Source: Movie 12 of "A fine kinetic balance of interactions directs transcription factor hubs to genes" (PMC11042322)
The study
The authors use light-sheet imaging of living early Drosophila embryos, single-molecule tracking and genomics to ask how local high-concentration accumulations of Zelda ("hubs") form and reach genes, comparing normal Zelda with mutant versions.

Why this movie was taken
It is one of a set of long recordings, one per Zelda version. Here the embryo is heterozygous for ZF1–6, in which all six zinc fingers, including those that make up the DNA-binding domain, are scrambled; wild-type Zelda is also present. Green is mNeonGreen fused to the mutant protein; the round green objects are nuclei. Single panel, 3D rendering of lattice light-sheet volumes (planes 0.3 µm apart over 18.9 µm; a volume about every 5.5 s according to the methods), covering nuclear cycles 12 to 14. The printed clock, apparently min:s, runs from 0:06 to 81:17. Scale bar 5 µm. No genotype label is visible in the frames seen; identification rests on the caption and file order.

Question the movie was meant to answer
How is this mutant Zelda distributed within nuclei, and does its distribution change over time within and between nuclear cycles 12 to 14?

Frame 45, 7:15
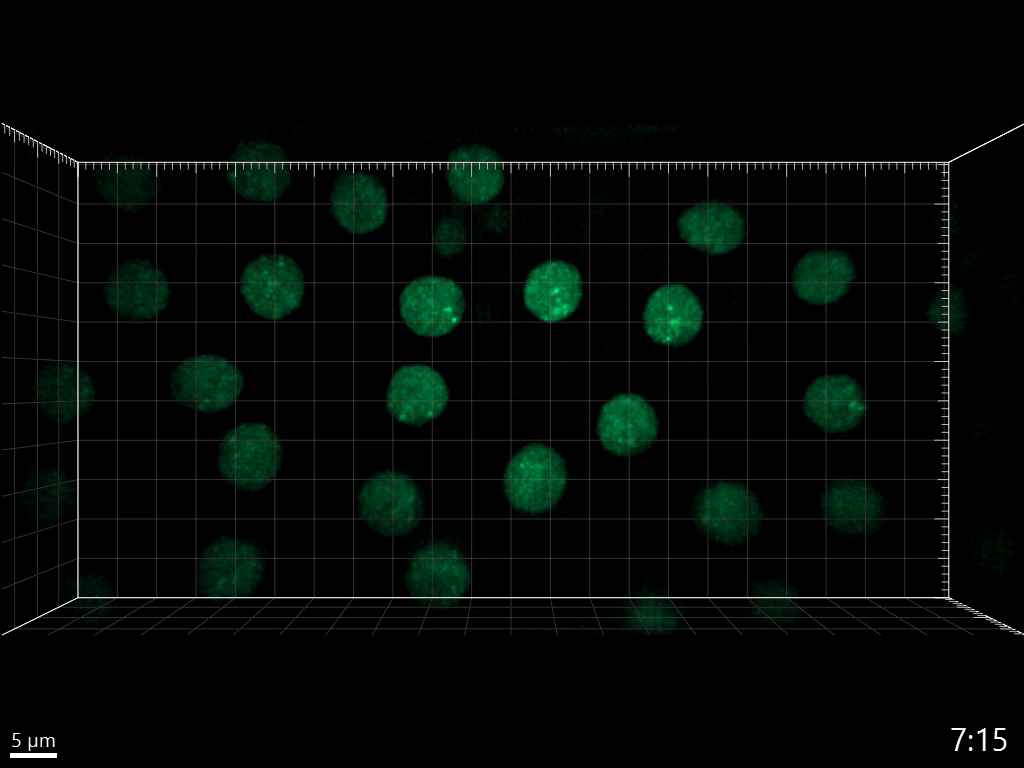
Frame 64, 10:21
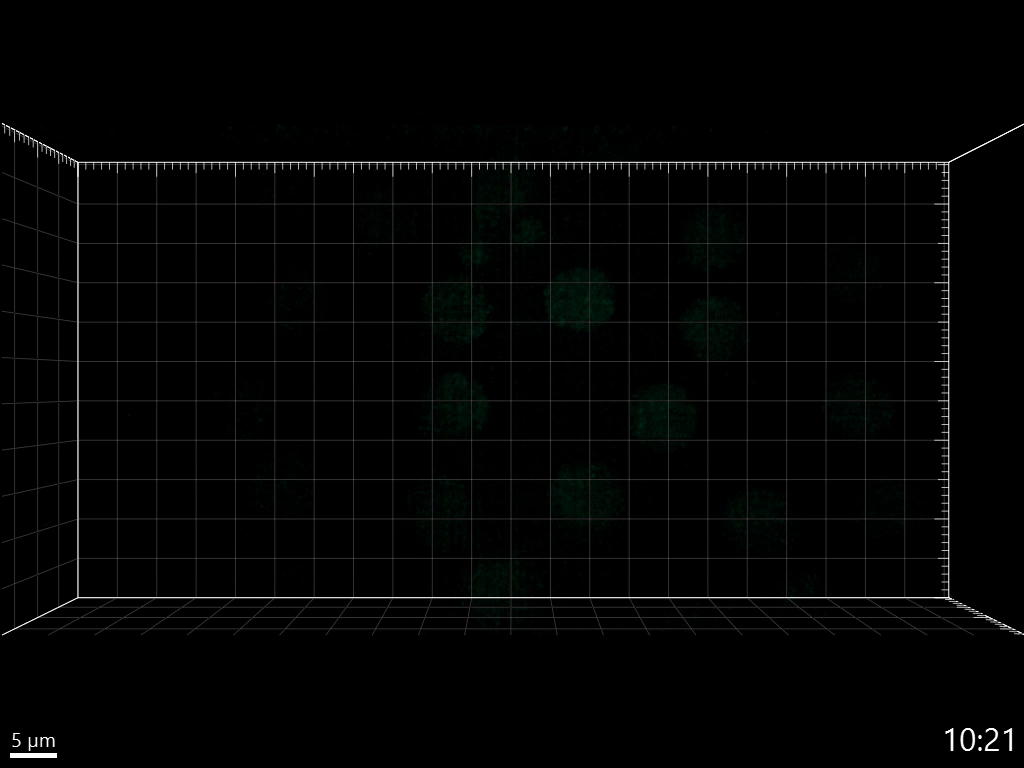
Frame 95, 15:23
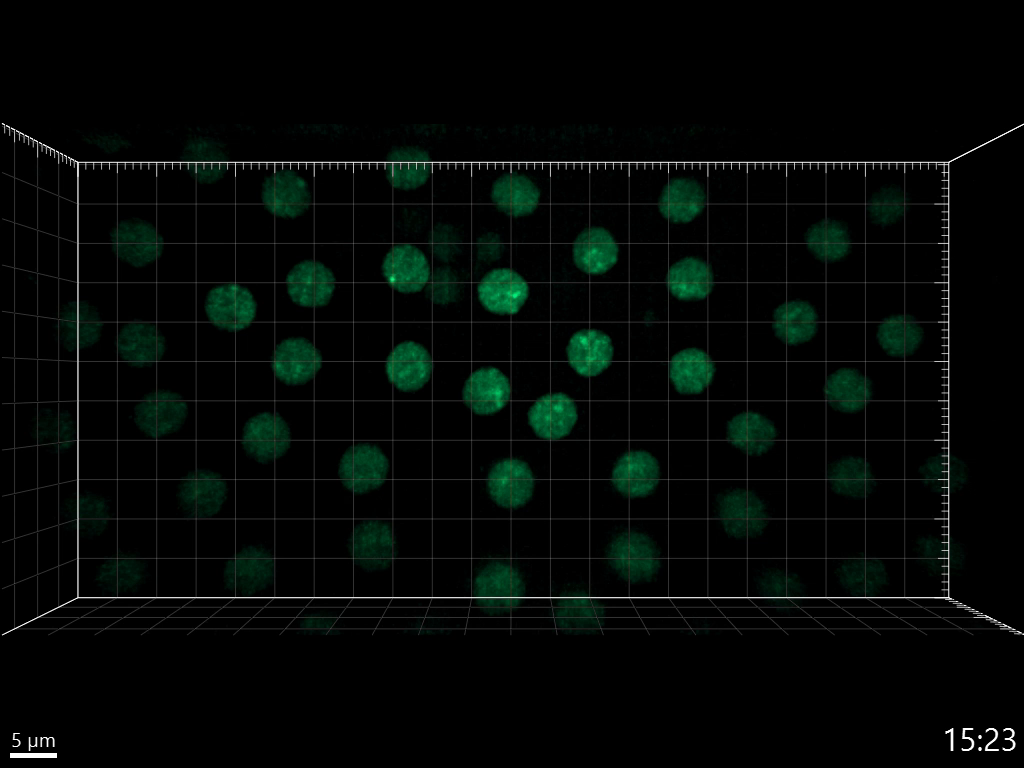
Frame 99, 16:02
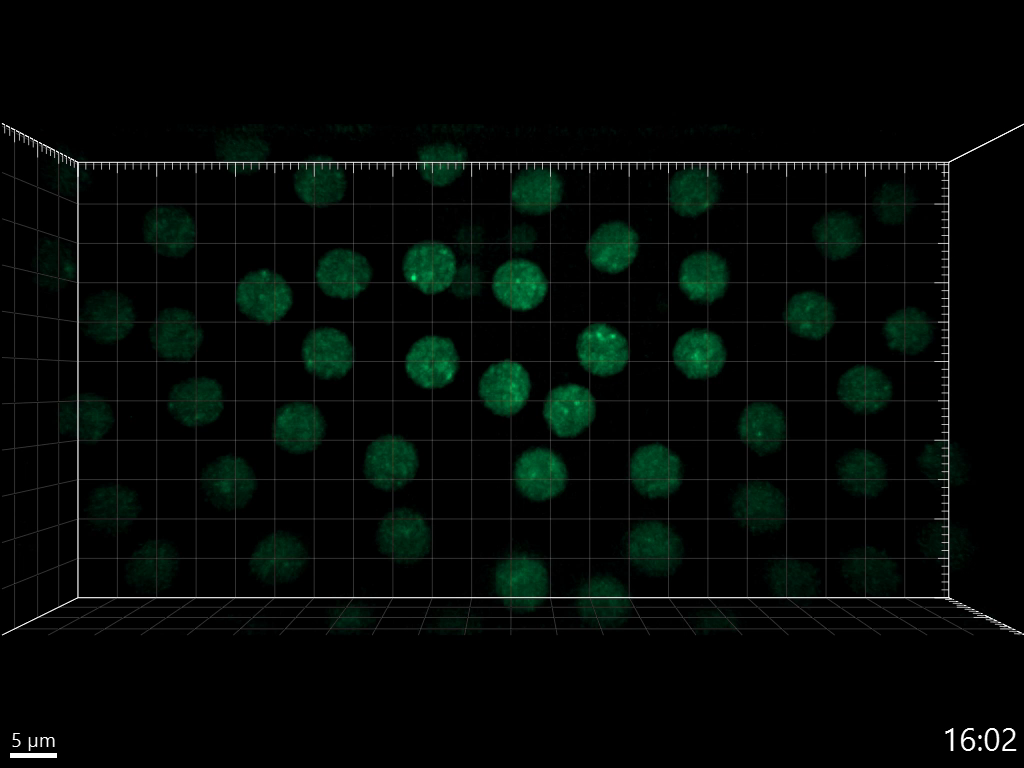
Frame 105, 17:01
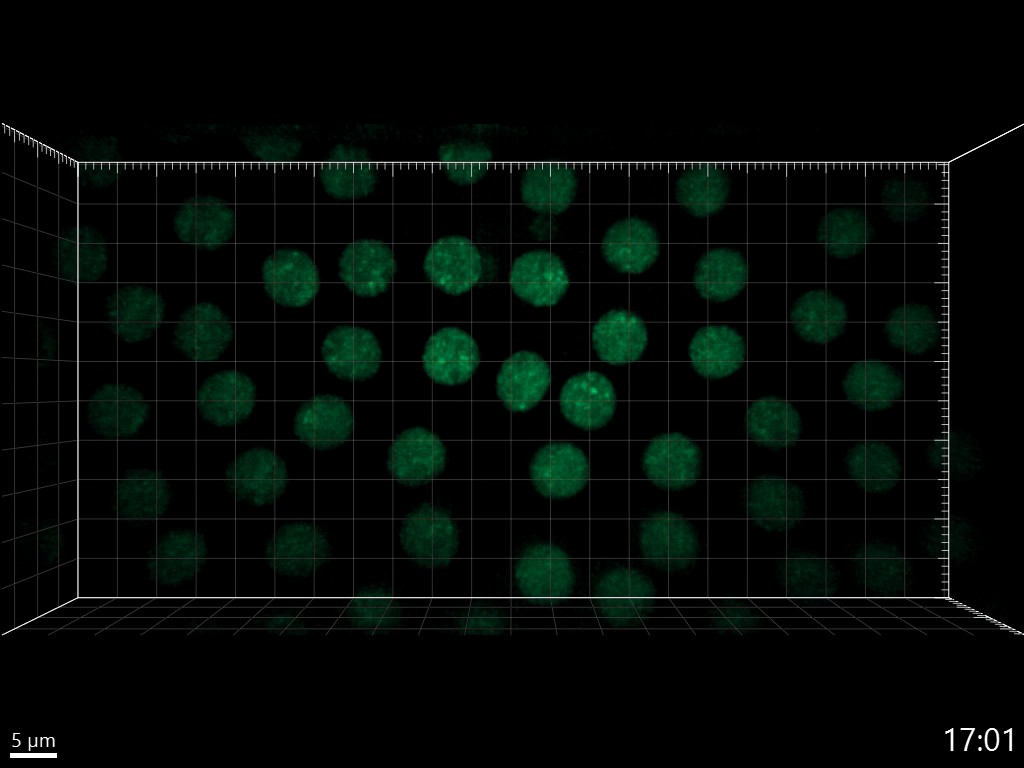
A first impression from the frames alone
A few strong, long-lived foci at fixed sites, often near the nuclear edge, without DNA-binding fingers. Seen: one nucleus keeps a close group at its edge for about two minutes around 7:00. In the next cycle an edge focus dims and brightens at one place for over a minute, and in cycle 13 another edge focus holds its place from 27:36 to about 28:44. Nearby nuclei of similar brightness lack such strong foci. Established: histone locus bodies, nucleolar precursors and satellite heterochromatin are few per nucleus and re-form each cycle. Inference: the mutant protein may dwell in one of these bodies through its disordered regions or scrambled sequence, with exchange making it flicker. These sites could differ in kind from the finer, short-lived specks.

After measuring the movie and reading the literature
Fingerless Zelda joins long-lived bright spots
In one young fly embryo that also carries normal Zelda, Zelda with scrambled zinc fingers forms bright spots that stay in place for about one to three and a half minutes in 29 of 121 tracked nuclei; similar lasting spots occur with normal Zelda, and the paper already plots long-lived ones for this mutant.

Zelda gathers in hubs. Here the green protein has all zinc fingers scrambled, with normal Zelda also present. The first reader saw a few strong foci that stay put, and suggested nuclear bodies. That suggestion cannot be tested here: there is no marker for any body, no depth, and no embryo lacking normal Zelda. The parts that could be tested went against it.

The foci themselves are real. In this one embryo 29 of 121 tracked nuclei in three successive cycles held a focus for about a minute or more (9/19, 10/35, 10/67), and 9 of 121 for at least ten frames; randomly rotating each frame gives almost none. A stricter threshold leaves 6 of 121. The left nucleus of the named trio has two such foci, the middle one a weaker one, the right one none. The next cycle's edge focus was found in 19 consecutive frames, about three minutes, while fluctuating more than twofold; the cycle 13 focus lasted 12. None is saturated.

Long-lasting foci are no nearer the edge than other specks, and one of six comparisons points the other way. They are not confined to a few central nuclei, and their absence from dim nuclei in cycles 12 and 13 is partly detection. Durations show a tail but no separate class. They are not special to this mutant: in cycle 13, at matched detection, foci of about a minute occur in 10/35 nuclei here, 2/16 with normal Zelda and 5/12 with ZF5; at a looser setting foci of at least 97 s occur in 11/35, 6/16 and 5/12. Normal Zelda's lower count at the first setting is weak evidence for a difference, from one embryo each.

I favour the tail of ordinary hubs (about 70%). Most long foci start early in interphase and the strong ones fade by its middle, as hub volume falls in Fig. 4B. Histone locus bodies are described as two large sites that dominate late for dBrd4, a poorer fit, but a nuclear body is not excluded (about 15%). How the mutant is recruited is unseen.

The paper already plots the core result. Fig. S7 puts about half of ZF1-6/+ hubs in a long-lived group with a median near 80 s, and the text says ZF1-6 enters hubs. The analysis leaves out the first two minutes of each cycle and uses windows of about 110 s, and captions cover only cycles 12-14. What remains is small: similar foci in cycle 11 and early interphase, a few lasting longer. A useful next step would be 3D tracking beside Mxc or GAF, without normal Zelda.

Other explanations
1. A fixed nuclear body or repeat locus (histone locus body, nucleolar precursor, satellite or GAF-rich chromatin): about 0.15. For: 0-2 long foci per nucleus, fixed place. Against the histone locus body: RNAPII forms two large ones per nucleus and dBrd4 there dominates in late interphase and mitosis (PMC10415302), whereas 92/121 nuclei show no long focus and the named foci fade by mid interphase; depth and detection limits weaken this. No marker, so not excluded.
2. Cluster or aggregate caused by the scrambled sequence: about 0.1. For: a few very bright foci. Against: they re-form each cycle, fluctuate, disperse, and similar lasting foci exist in ZLD and ZF5.
3. Rendering, projection or tracking artefact: about 0.05. Against: grid removed, rotation null near zero, no saturation. Overlap in depth or relinking of neighbouring foci could still lengthen some tracks.

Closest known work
PMC11042322 (opened; source), nearest: Fig. S7 long-lived ZF1-6/+ hubs, nc12-14. Left as new: only that in this one embryo such foci are also seen in nc11 and the first minutes of interphase, and 9/121 nuclei hold one >=10 frames.
PMC6307861 (opened): wild-type Zelda hubs vary widely in size and 'persist for highly variable amounts of time', with sub-second exchange; no finger mutant.
PMC10415302 (opened, passages): RNAPII clusters at two histone locus bodies form without Zelda, the smaller ones need it; no finger mutant.
PMC3160328 (opened, passages): Myc concentrates in histone locus bodies; precedent only.
PMC9667882, PMC8897465, PMC8079149 (openings only): RNAPII clusters disperse later in interphase; GAF bookmarking and pioneering; context.

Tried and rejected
Edge enrichment: rejected. Persistent focus in the right nucleus of the trio: rejected. Chance relinking: rejected by rotation null. Saturation: rejected. Separate class: not seen. Specificity to ZF1-6/+: not supported. Failed runs: a check gave no output; segmentation of the other movies failed in checks because the drawn box was filled, and worked in a check for ZLD nc13 and ZF5 nc13 (incomplete nuclei), not for ZF5 nc12. Not tested: sister symmetry, 3D registration, daughters.

